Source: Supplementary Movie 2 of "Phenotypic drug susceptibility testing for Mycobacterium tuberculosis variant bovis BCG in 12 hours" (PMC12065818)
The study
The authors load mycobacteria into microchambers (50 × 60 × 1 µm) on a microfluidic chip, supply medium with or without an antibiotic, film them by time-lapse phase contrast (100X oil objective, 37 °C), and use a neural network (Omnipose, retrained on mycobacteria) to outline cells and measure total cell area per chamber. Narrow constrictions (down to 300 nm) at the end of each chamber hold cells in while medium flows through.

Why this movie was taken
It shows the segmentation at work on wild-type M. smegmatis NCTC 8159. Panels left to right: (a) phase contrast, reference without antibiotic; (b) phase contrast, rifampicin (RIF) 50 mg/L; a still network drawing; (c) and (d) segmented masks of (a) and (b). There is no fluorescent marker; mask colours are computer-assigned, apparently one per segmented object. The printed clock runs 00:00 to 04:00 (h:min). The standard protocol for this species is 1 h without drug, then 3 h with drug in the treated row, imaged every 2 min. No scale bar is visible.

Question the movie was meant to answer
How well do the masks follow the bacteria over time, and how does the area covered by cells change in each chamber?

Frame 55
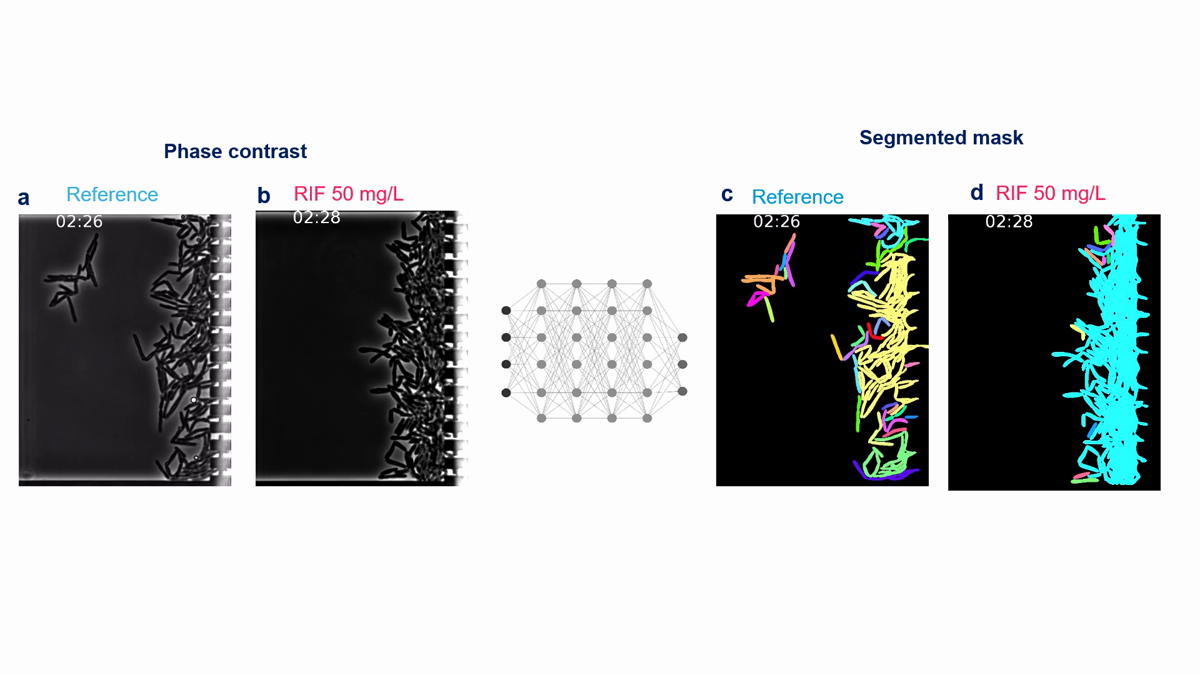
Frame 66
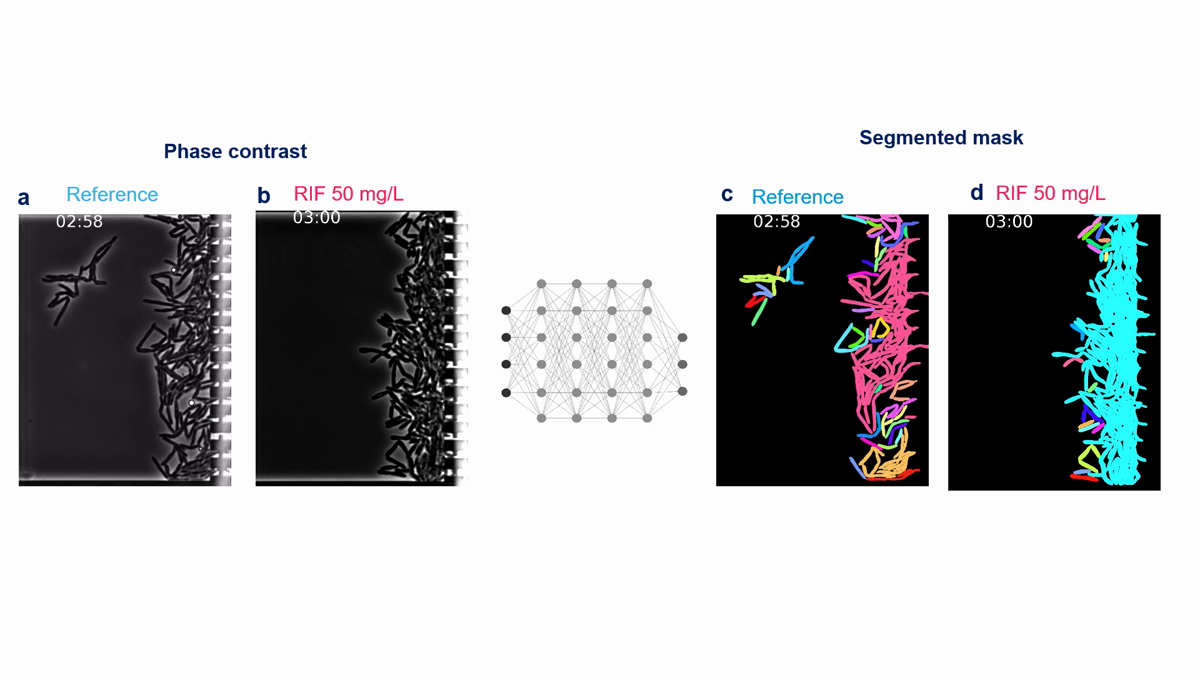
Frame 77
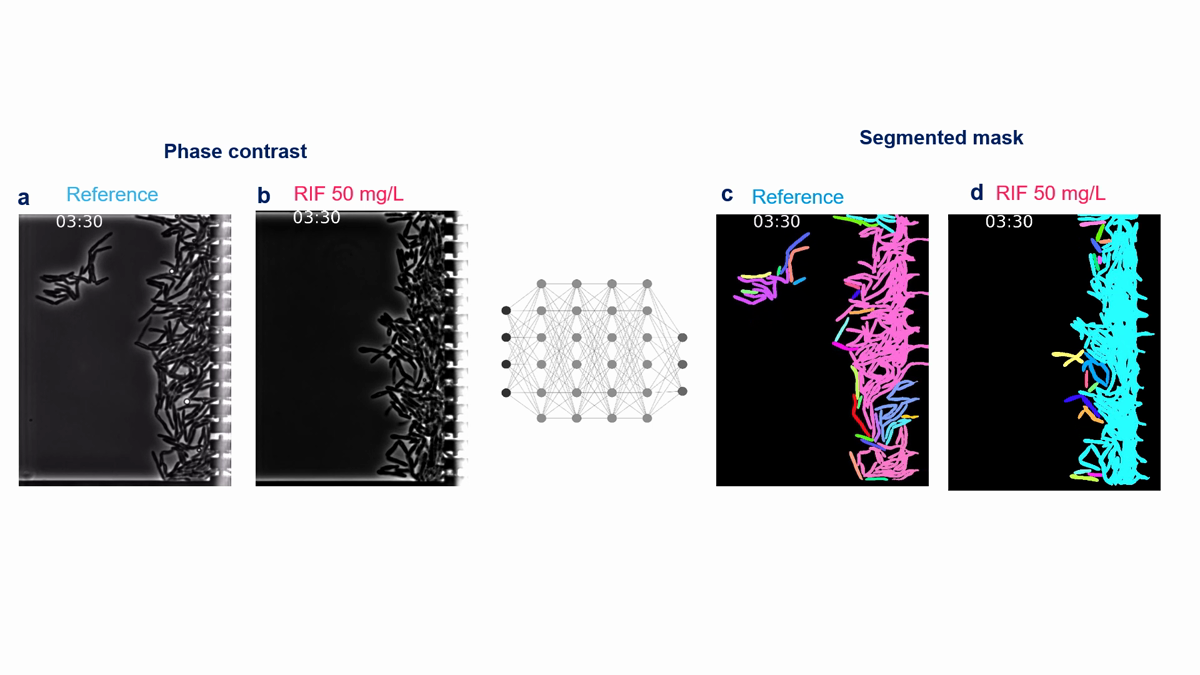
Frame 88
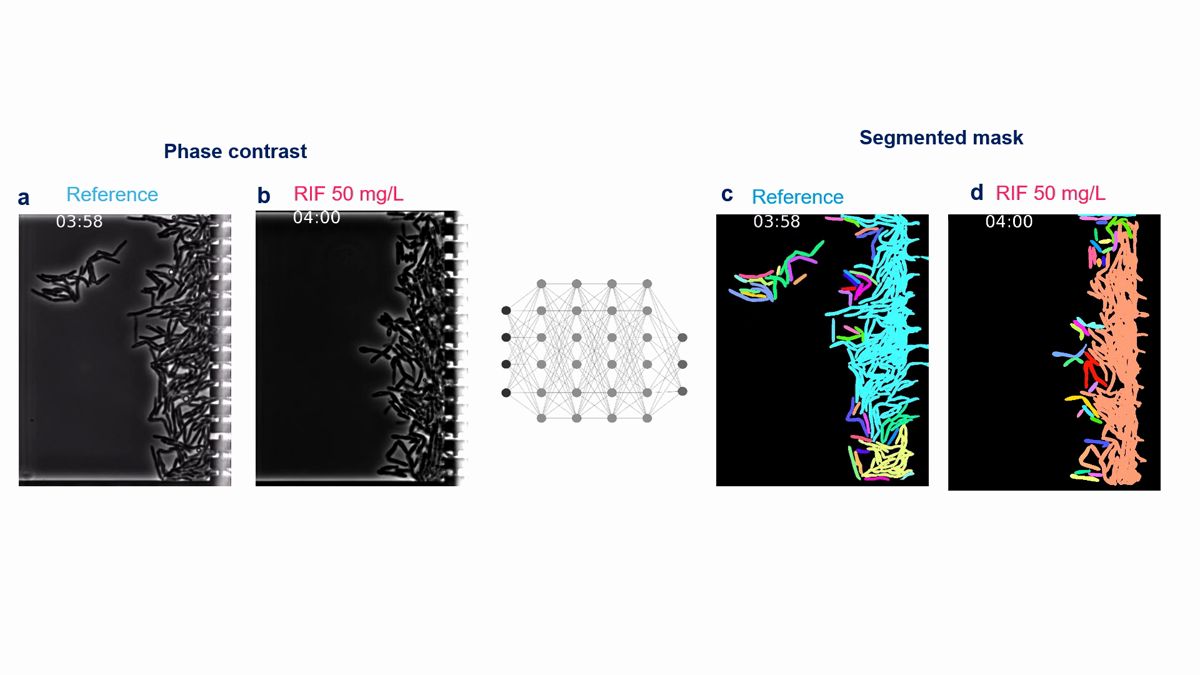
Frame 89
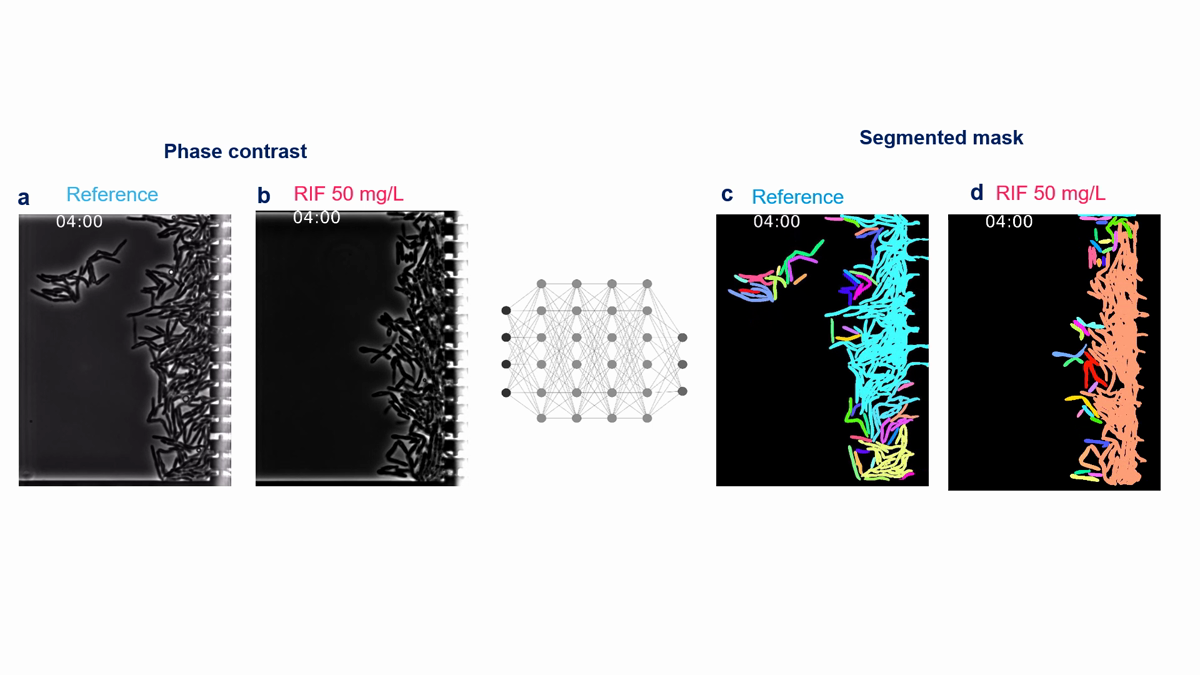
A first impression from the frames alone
Treated cells fade singly and abruptly after growth stops, and the first losses cluster among neighbours. Seen: area has been flat or falling since about 02:38. Rods beside the loop and one of the hook's rods then turn from dense to pale at about 03:18-03:26, and the nearby block of parallel rods is gone by 03:30. Later fades at about 03:36 and 03:46-03:50 lie elsewhere. Each fade takes about one time step while neighbours stay dense. Knowledge: rifampicin blocks RNA synthesis and does not attack the wall directly, so early bursting is not its expected main effect. One earlier study cited in the notes saw few lyses at a lower dose. Inference: cells may fail suddenly when wall or membrane upkeep stops. The early cluster could reflect shared lineage, shared cell-cycle stage, induced lysis (a prophage is one speculative cause) or local mechanical stress. Focus change or slippage could mimic some events, and the number of events is small.

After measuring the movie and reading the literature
A few rifampicin-treated bacteria suddenly turn pale
In one rifampicin chamber, five bacteria at the colony edge appear to lose their dark, dense look within a frame step while neighbours stay dark, which suggests lysis, but one untreated bacterium does much the same and neither a drug effect nor clustering was tested.

What could not be tested comes first. There is no dye, so lysis is inferred. Cells at risk were not counted and there is one chamber per condition, so a drug effect on fading is untested. Positions and lineages were not shuffled, so clustering is untested too.

A bacterium in phase contrast is dark because its cytoplasm is dense; when the envelope gives way a pale outline remains. By eye, five resolved rods at the edge of the single rifampicin chamber do this late in the movie: two beside the open loop (frames 74-75), a hook rod (76), the lower of two touching rods at the upper wall (79) and one beside the fork (84). Three are also clear in intensity, while control rods and the touching partner stay flat. The other two, the left loop rod and the hook rod, remain nearly black along their darkest line and rest on their thin, grey look. Framing and background were stable. Lysis or leakage is the best reading of these few cells.

Growth had stopped before this. Masked area peaked near 02:38 and ended 11.7% lower, against a 2.3-fold rise without drug. About 3.5% was lost before the first fade seen, so visible fades are not the whole of the shrinkage.

Several results go against the first report. The 'gone' block of parallel rods swung one frame earlier and left no two-rod outline; the pale remnant sits where a third, short rod had been, so the pair may simply have moved. Without it the early cluster is three rods, in a region loose enough for ghosts to be seen. And one untreated rod turned thin and grey at about 03:14, though its intensity change is small. Five against one is not a tested difference. The automatic detector missed visible cases. The bedaquiline movie showed no clear case in 16 sampled frames; no second rifampicin movie exists here.

The source paper plots the population side: growth rate below zero in rifampicin 10 mg/L in both replicates, with lysis offered as an example cause of shrinkage. It does not show single events in the parts I read. The nearest opened study recorded two lyses among 150 cells in 20 ug/ml rifampicin; another found most cells dead by 12 h. What remains new is small: the abrupt timing and positions of five fades in one chamber. The network kept one faded rod as a cell to the end, a point worth checking for area-based assays.

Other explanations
1. Focus change or lifting out of plane: about 10-15% per event. Against: adjacent rods stay black and outlines remain in place for up to 15 frames. Not excluded for E1 and E3, which remain dark along their axis.
2. Slippage: unlikely for E2, E5, E6, which leave an outline; about 60% for the two-rod block; contributes to E3.
3. Sporadic, drug-independent lysis (handling, light, mechanical load): about 30% as the main cause. For: the reference event at about 03:14. Against: 5 versus 1, but without denominators this is not a test.
4. Cluster from shared lineage or cycle stage: untested. Prophage: untested, under 5%. Up to four sites (E1, E2, E3, block) lie within about 50 px of a bank about 265 px long. My hand estimate, after the fact and not a tool result, is p about 0.02 for four independent points, about 0.1 if E3 and the block are one incident; and if the block is not a fade the cluster is three rods. Ghosts are also only visible where packing is loose.
5. Mechanical coupling: a rod that goes limp lets jammed neighbours shift. Fits E3 fading as the block swings; plausible (about 50%), inferred from one incident.

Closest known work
Nearest: PMC6181997 (opened, keyword passages). M. smegmatis in flow chambers, 20 ug/ml rifampicin, 150 cells over 6 h: most did not elongate, about 13% grew, 2 lysed. Same: a minority lysing while most are arrested. Differs: lower dose, reporter strain, no spatial analysis in the passages read. What is left as new: only the one-step timing and positions of 5 fades in one chamber at 50 mg/L.
PMC8433163 (opened, keyword passages): most M. smegmatis dead by PI or lost fluorescence after 12 h of rifampicin on chip; no abrupt phase-density loss in the passages read.
PMC12065818 (source, opened): population shrinkage, lysis suggested.

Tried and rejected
Drift and background checks: stable; the bottom-wall strip was uninformative. First mask count used wrong vertical limits, replaced by a check. Fixed-window minimum was confounded by neighbours, replaced by along-rod profiles, which in turn give little for E1, E3 and the reference rod. The automatic detector missed visible fades and was not used for counts. A search on prophage induction by rifampicin returned nothing on mycobacteria. Global claims of a drug-specific rate and of clustering were dropped for lack of denominators and independent events.

